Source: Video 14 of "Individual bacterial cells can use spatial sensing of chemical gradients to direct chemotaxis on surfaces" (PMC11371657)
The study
The authors use microfluidics, cell tracking and fluorescent reporters to study how surface-attached Pseudomonas aeruginosa, which move by pili-based twitching, sense gradients of the chemoattractant succinate.

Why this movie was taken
It is one of 16 fields of view (three experiments) used to score stationary cells in a gradient whose direction is swapped by 180°. Cells are a PAO1 ΔpilT strain expressing PilT–YFP, a fusion of the pilus retraction motor. Cells and YFP signal appear white/grey; bright white spots are local PilT–YFP accumulations. False-colour blue is dye marking the medium with succinate (2 mM); undyed, dark medium has none. The arrow at the bottom points toward increasing succinate. Flow runs top to bottom. Single panel, 63× objective; YFP was imaged about every 2.5 min. The printed clock runs from 0.0 to 60.0 min; playback pauses in places, and labels mark cells the authors scored. Scale bar 10 µm.

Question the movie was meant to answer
When the gradient direction is swapped, does PilT–YFP distribution change within stationary cells, and if so, how does any change relate to the gradient direction?

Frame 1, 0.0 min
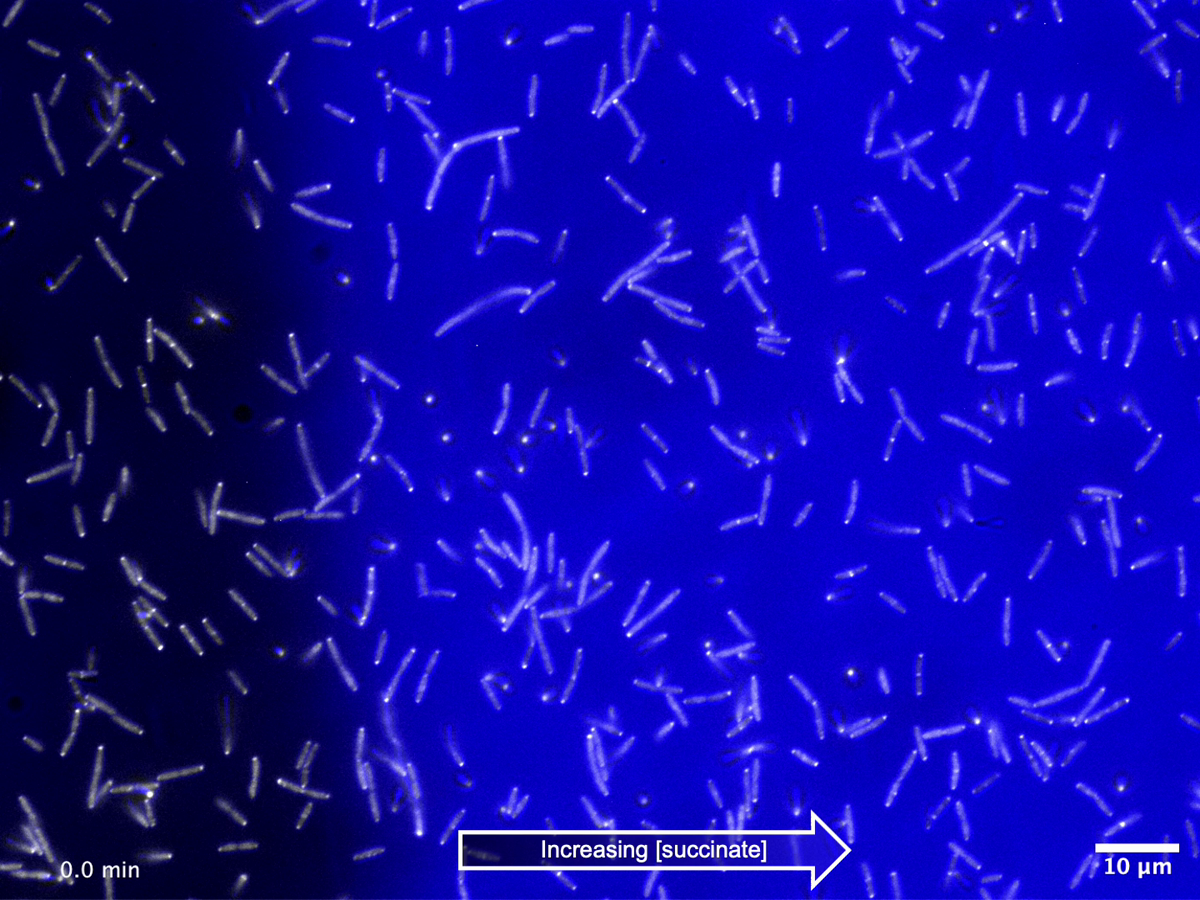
These are surface-attached *P. aeruginosa* rods, whose type IV pili work as polar grappling hooks. In earlier work, the ATPase PilB extends a pilus from a cell pole and PilT depolymerises it, dragging the cell toward wherever the tip is anchored. The pole with active pili therefore sets the direction of travel, and a twitching cell can reverse by switching poles. Here PilT–YFP replaces the native motor, so a local accumulation reports where retraction machinery is gathering, though not that a pilus is retracting. Following stationary cells through a gradient swap tests whether one cell body can sense direction across its own length of a few micrometres, because such a cell cannot compare concentrations by travelling. If it can, PilT might shift between poles.

At the start, most rods show diffuse, presumably cytoplasmic PilT–YFP plus compact spots at one or both poles, often unequal. Rods lie at many angles, and bright poles face both up- and down-gradient, so no shared polarity is obvious by eye. The dye rises from low to nearly full over about 15 µm, roughly four cell lengths, and most cells lie beyond that in nearly uniform dye. The cue should be strongest in the transition, although the dye stands in for succinate and the two may not spread equally. One frame cannot yet show whether any spot is stable.

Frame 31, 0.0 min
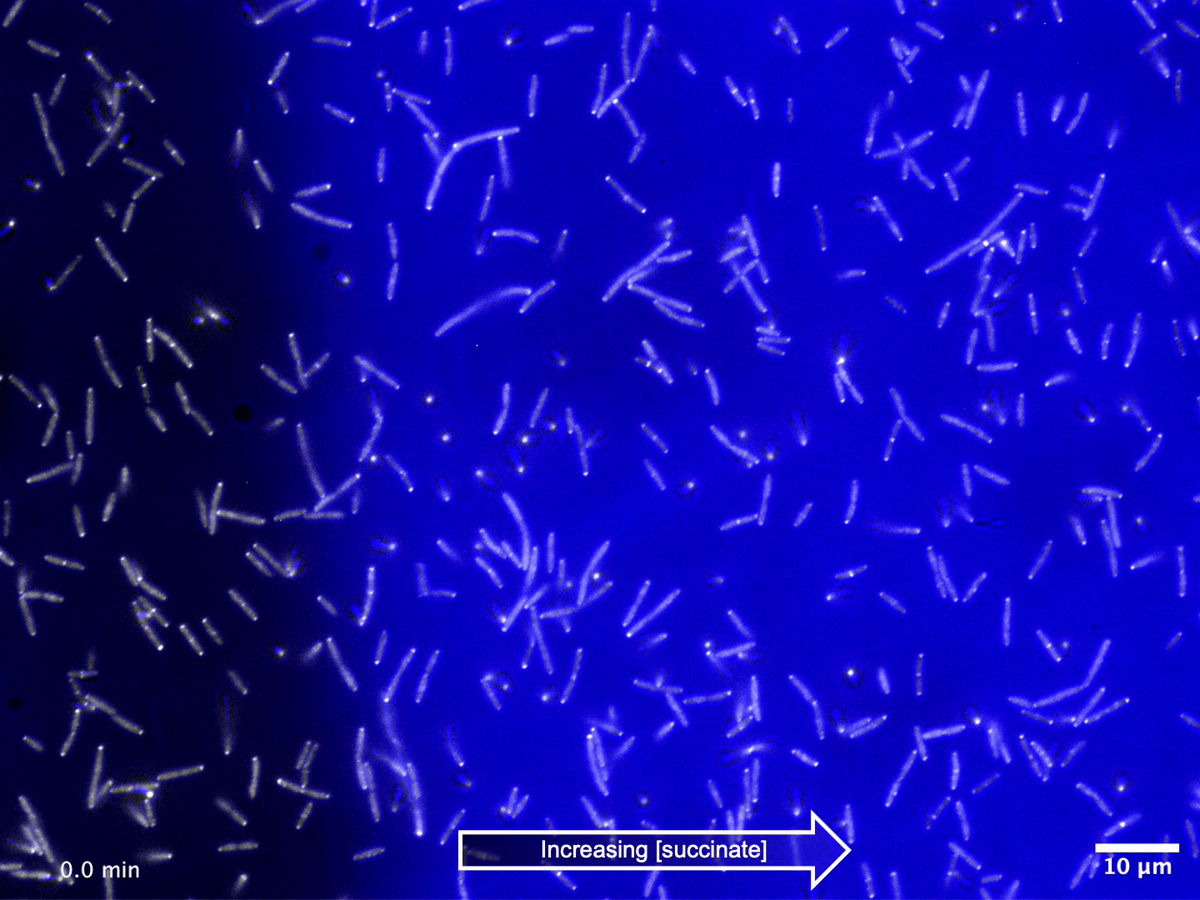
The cells have not changed: the clock still reads 0.0 min, so this is a playback pause with no biological time passing. The identical PilT–YFP spots therefore say nothing yet about whether the motor stays put or exchanges between poles; that needs the next fluorescence time point, about 2.5 min on.

The held frame does refine the baseline. Besides polar spots, a few rods carry a compact PilT–YFP spot near mid-cell. Some of these probably mark division sites, where two new poles are forming, though overlapping neighbours or non-polar clusters could look the same. Such cells would be poor compasses, because a new spot there could reflect the cell cycle and not succinate sensing. The useful comparison is the balance between the two opposite poles of the same stationary cell, before and after the gradient reverses.

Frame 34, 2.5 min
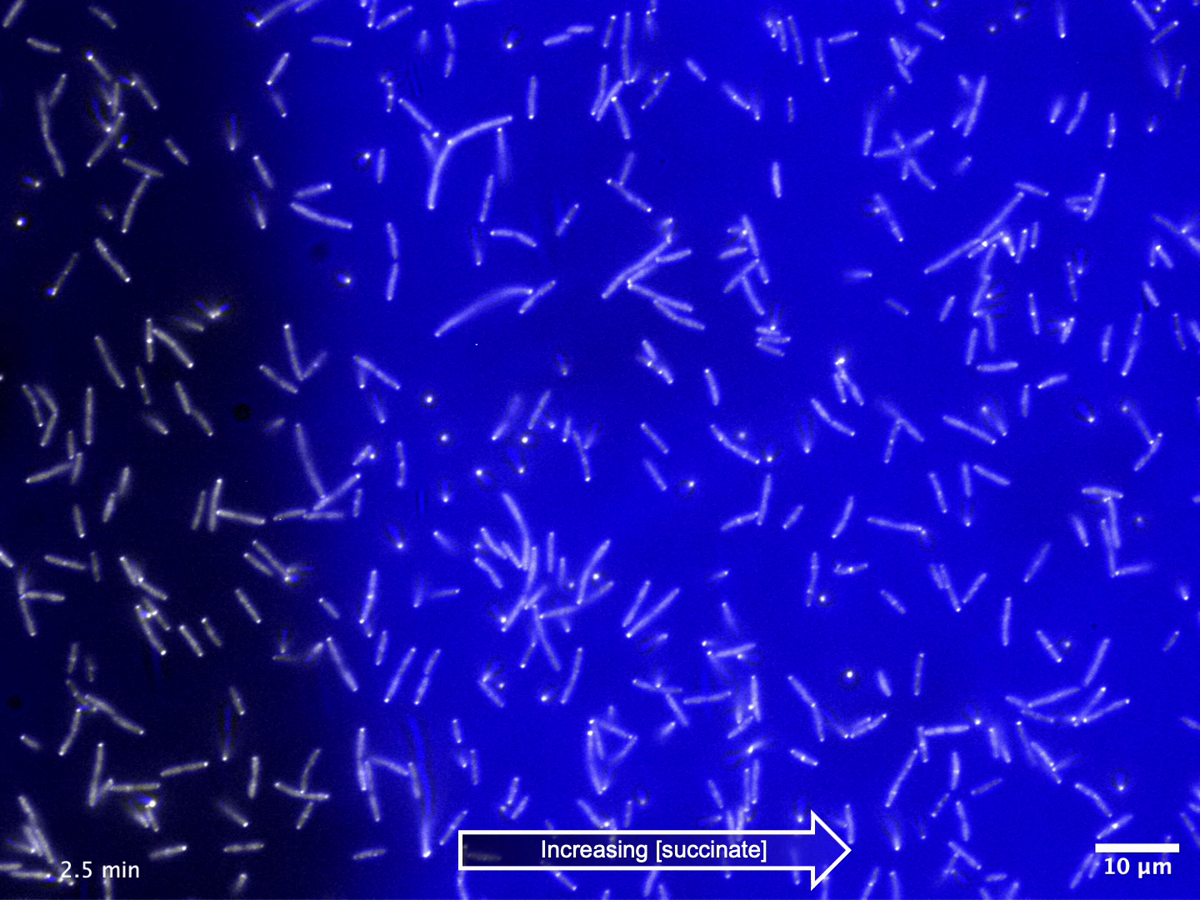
Most rods stay put and keep their PilT–YFP spots at the same poles over these 2.5 min, as in several slanted rods at the edge of the succinate stream. Polar accumulations therefore outlast one imaging interval here, although individual PilT molecules could still exchange with the cytoplasmic pool. Spot brightness shifts slightly in some cells, but one time point cannot separate redistribution from changes in focus or tilt.

A minority of cells moved: a few rods appear at new places, others are gone, and one blurred rod on the succinate-free side now lies flat and separate from its neighbour. Twitching driven by the PilT fusion, flow-driven pivoting and attachment or detachment could all contribute, and only continuous tracking would tell them apart. Such cells are unsuitable for scoring.

The gradient still points the same way, so this is pre-swap behaviour. Poles with bright spots still face both ways, with no common shift apparent.

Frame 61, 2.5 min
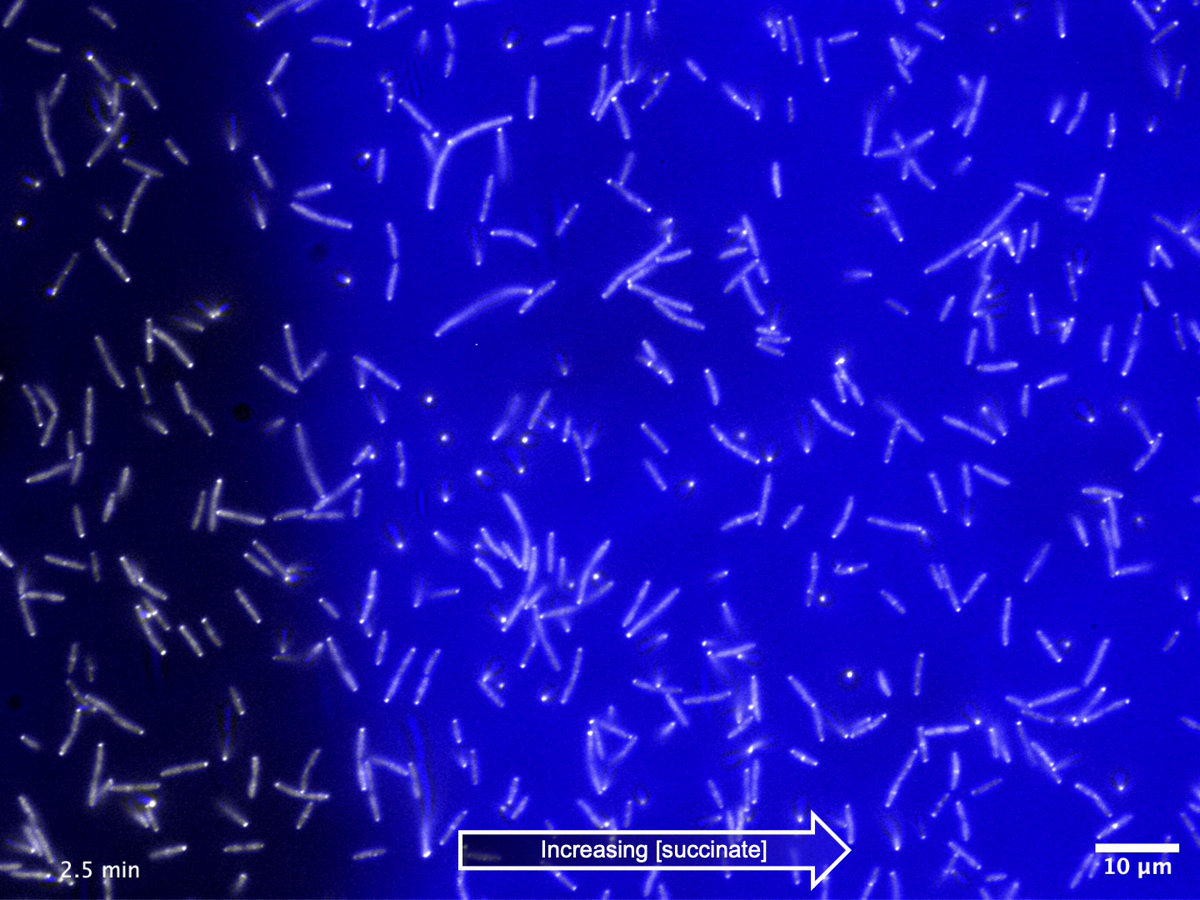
The cells and their PilT–YFP spots are unchanged because playback is paused: the clock remains at 2.5 min, so no biological time has passed. The unchanged poles add no evidence for stable polarity beyond the earlier comparison between 0.0 and 2.5 min.

The held view helps to judge which rods have a directional cue. The dye is not saturated in the display and levels off within about 20 µm of the stream edge, so rods deeper in the stream sit in nearly uniform dye; the small further rise toward the far side could be uneven illumination. Succinate itself is a small molecule and may spread further than the dye, in which case those rods would still feel a weak gradient that the dye does not show. Which cells can sense it cannot be judged from this image. The gradient has not yet been swapped, so these poles remain the reference against which any later shift of the retraction motor should be measured.

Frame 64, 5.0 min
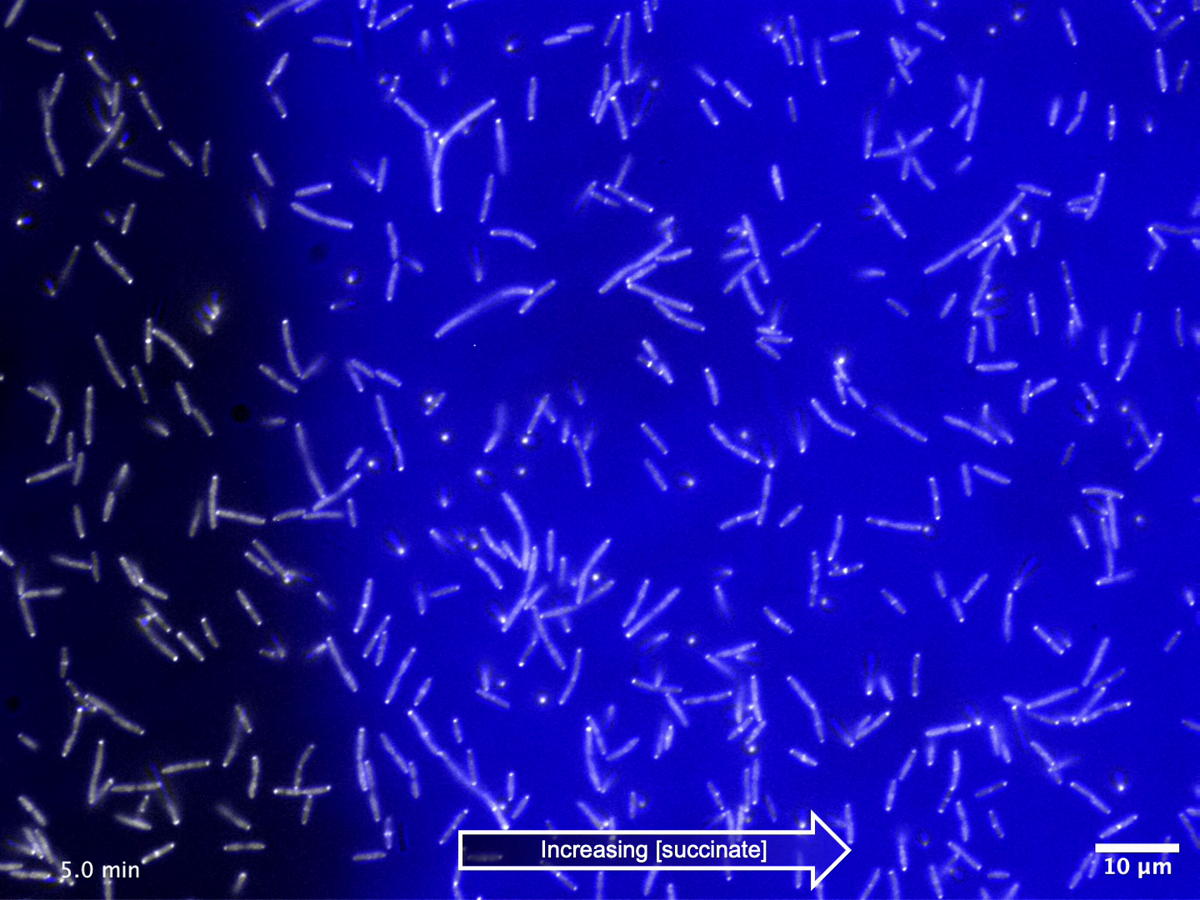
Most rods remain anchored with their PilT–YFP spots at the same poles, so polar accumulations now persist across two imaging intervals while the gradient holds its direction. The T-shaped pair and the slanted rod at the stream edge are examples. Spots become less distinct from the cell body in most rods at once, on both sides of the stream edge: in rods that can be matched, the brighter pole falls from about 1.9 to 1.5 times the body. A change shared this widely, with succinate constant, is probably focus, and it sets the size of fluctuation that a real response would have to exceed. Stable polarity fits, but so does back-and-forth switching faster than 2.5 min, which this sampling would miss.

A moving minority continues to rearrange. Near the downstream stream edge, a long, blurred body at the previous time point is replaced by a sharply focused, bent filament or end-to-end chain with several PilT–YFP spots. It is probably the same structure swung flat by flow or pulled by pili, though its identity is uncertain. Spots along it could mark septa or junctions between cells.

Several compact bright points among the rods are probably upright cells seen end-on. Their brightness partly reflects viewing along the cell, so they cannot report polarity between two poles.

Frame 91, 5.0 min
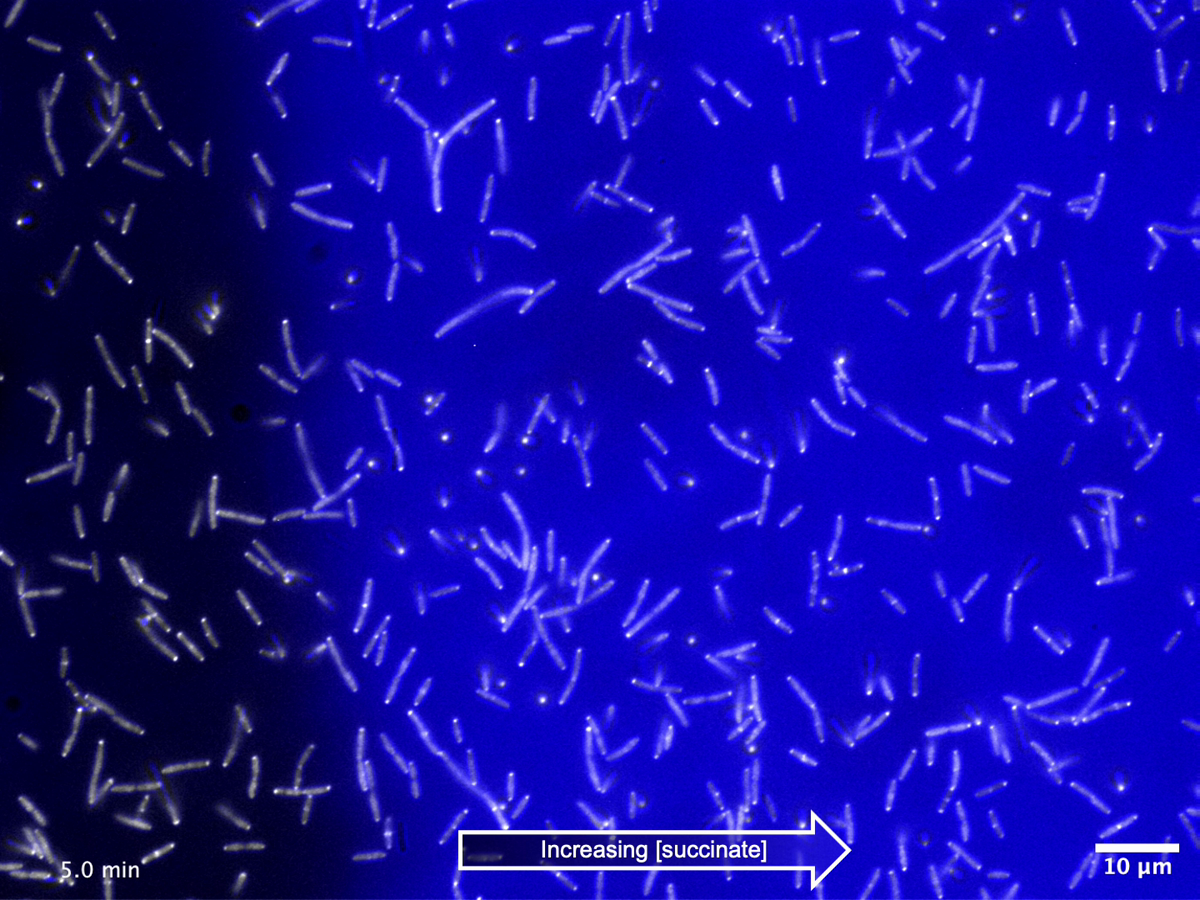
The cells did not change over this interval: playback is paused at 5.0 min, so the matching PilT–YFP spots add no evidence that polarity is stable.

The held view does show that orientation affects how much each stationary rod can report. In the T-shaped pair at the stream edge, one rod lies nearly along the gradient, so its two poles sit at different succinate levels, while its partner lies nearly across it, so its poles experience almost the same level. If PilT placement depends on a concentration difference along the cell body, the first rod should carry the stronger cue and the second should serve as a rough internal control. The bright spot where the two meet is ambiguous, because it could be the pole of the first rod or a cluster in the side of the second. The gradient has still not been swapped, so this remains baseline.

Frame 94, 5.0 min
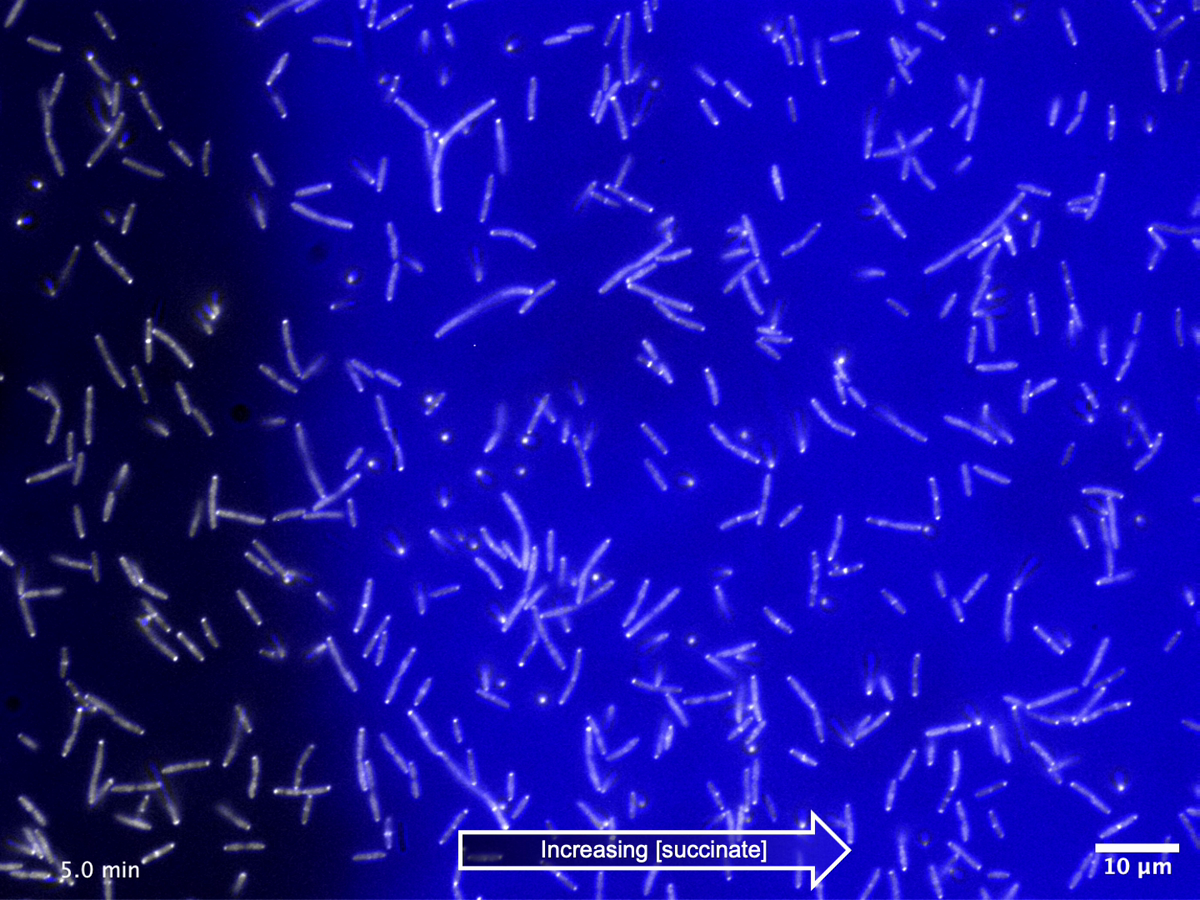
The cells did not change: playback is still held at 5.0 min, so the identical PilT–YFP spots add no evidence about how long polarity lasts.

One earlier point needs tightening. The T-shaped pair lies mostly on the succinate-free flank of the transition, so the rod aligned with the gradient may see only a small absolute difference in succinate between its poles, although the fractional difference could be large. Which of these matters depends on how the receptors respond at low occupancy, which this frame cannot show.

On the same flank, one short rod carries an unusually bright PilT–YFP spot near mid-cell, close to the tip of a curved neighbour. It could be a cluster at a division site or the end of an overlapping or upright cell, so it should not be read as polar retraction machinery. The gradient has not yet reversed.

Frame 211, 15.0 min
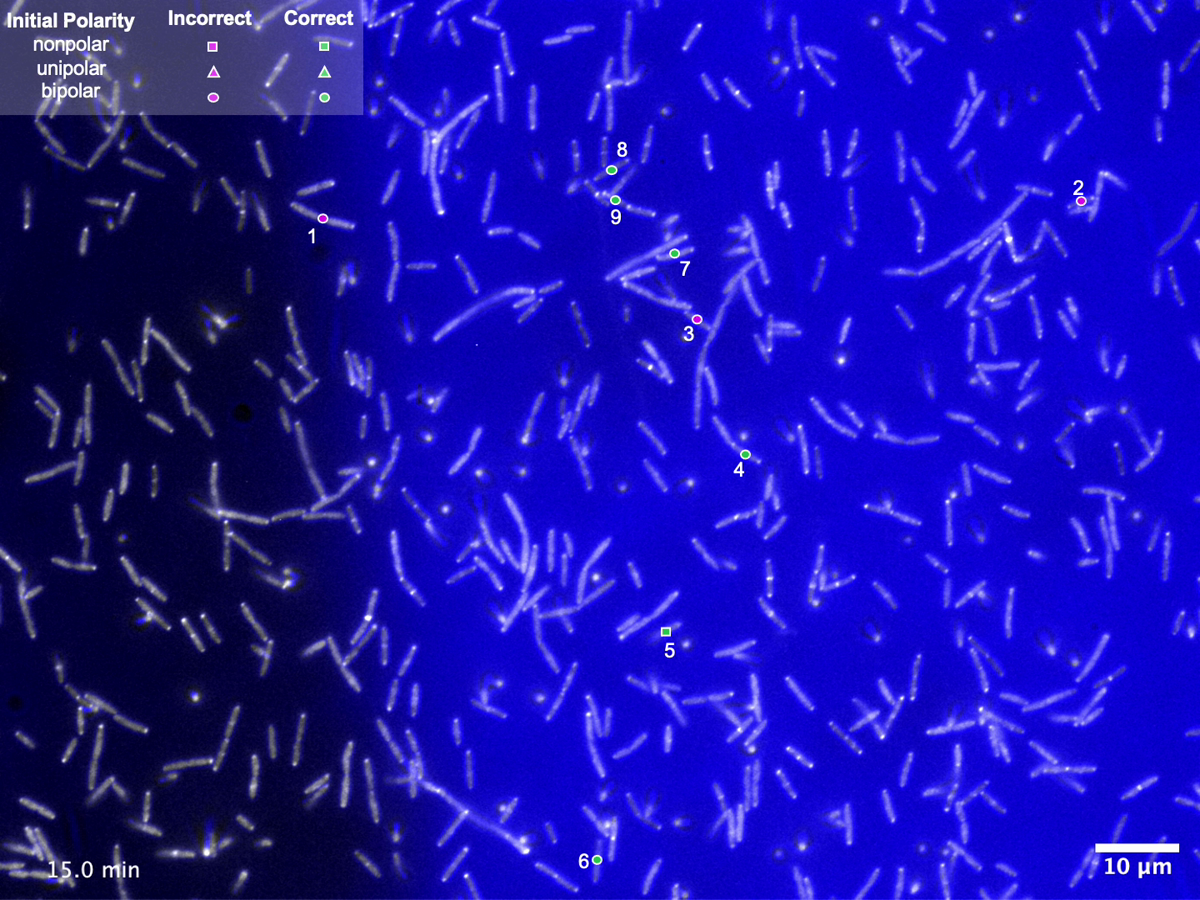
Most anchored rods keep their PilT–YFP patterns over these 10 min, so the baseline extends to 15.0 min with no shared turn of bright poles toward succinate. Other rods keep rearranging: a separate rod settles beneath the T-shaped pair, and a long curved chain forms within the succinate stream. A spot near the stream edge becomes very bright as two rods meet, so overlap may explain it as well as PilT recruitment.

The dye edge moves about 3 to 4 µm toward the richer side, lowering succinate around cells there, but its direction has not reversed.

The authors now mark nine cells, eight initially bipolar and one nonpolar, with six scored correct and three incorrect. Because the key describes initial polarity, the outcomes presumably refer to what PilT does after the swap. Only cell 1 sits in the dye transition; the others lie roughly 30 to 90 µm inside the stream, where the dye is nearly flat, so any cue there must be shallow. Cell 6 lies where the arrow is normally drawn, which probably explains why the arrow is lifted here. Some marked cells are imperfect baselines: cells 3 and 8 reached these places only by about 12.5 min, and cell 5 is tilted, with one end blurred, so its nonpolar look may partly reflect its angle.

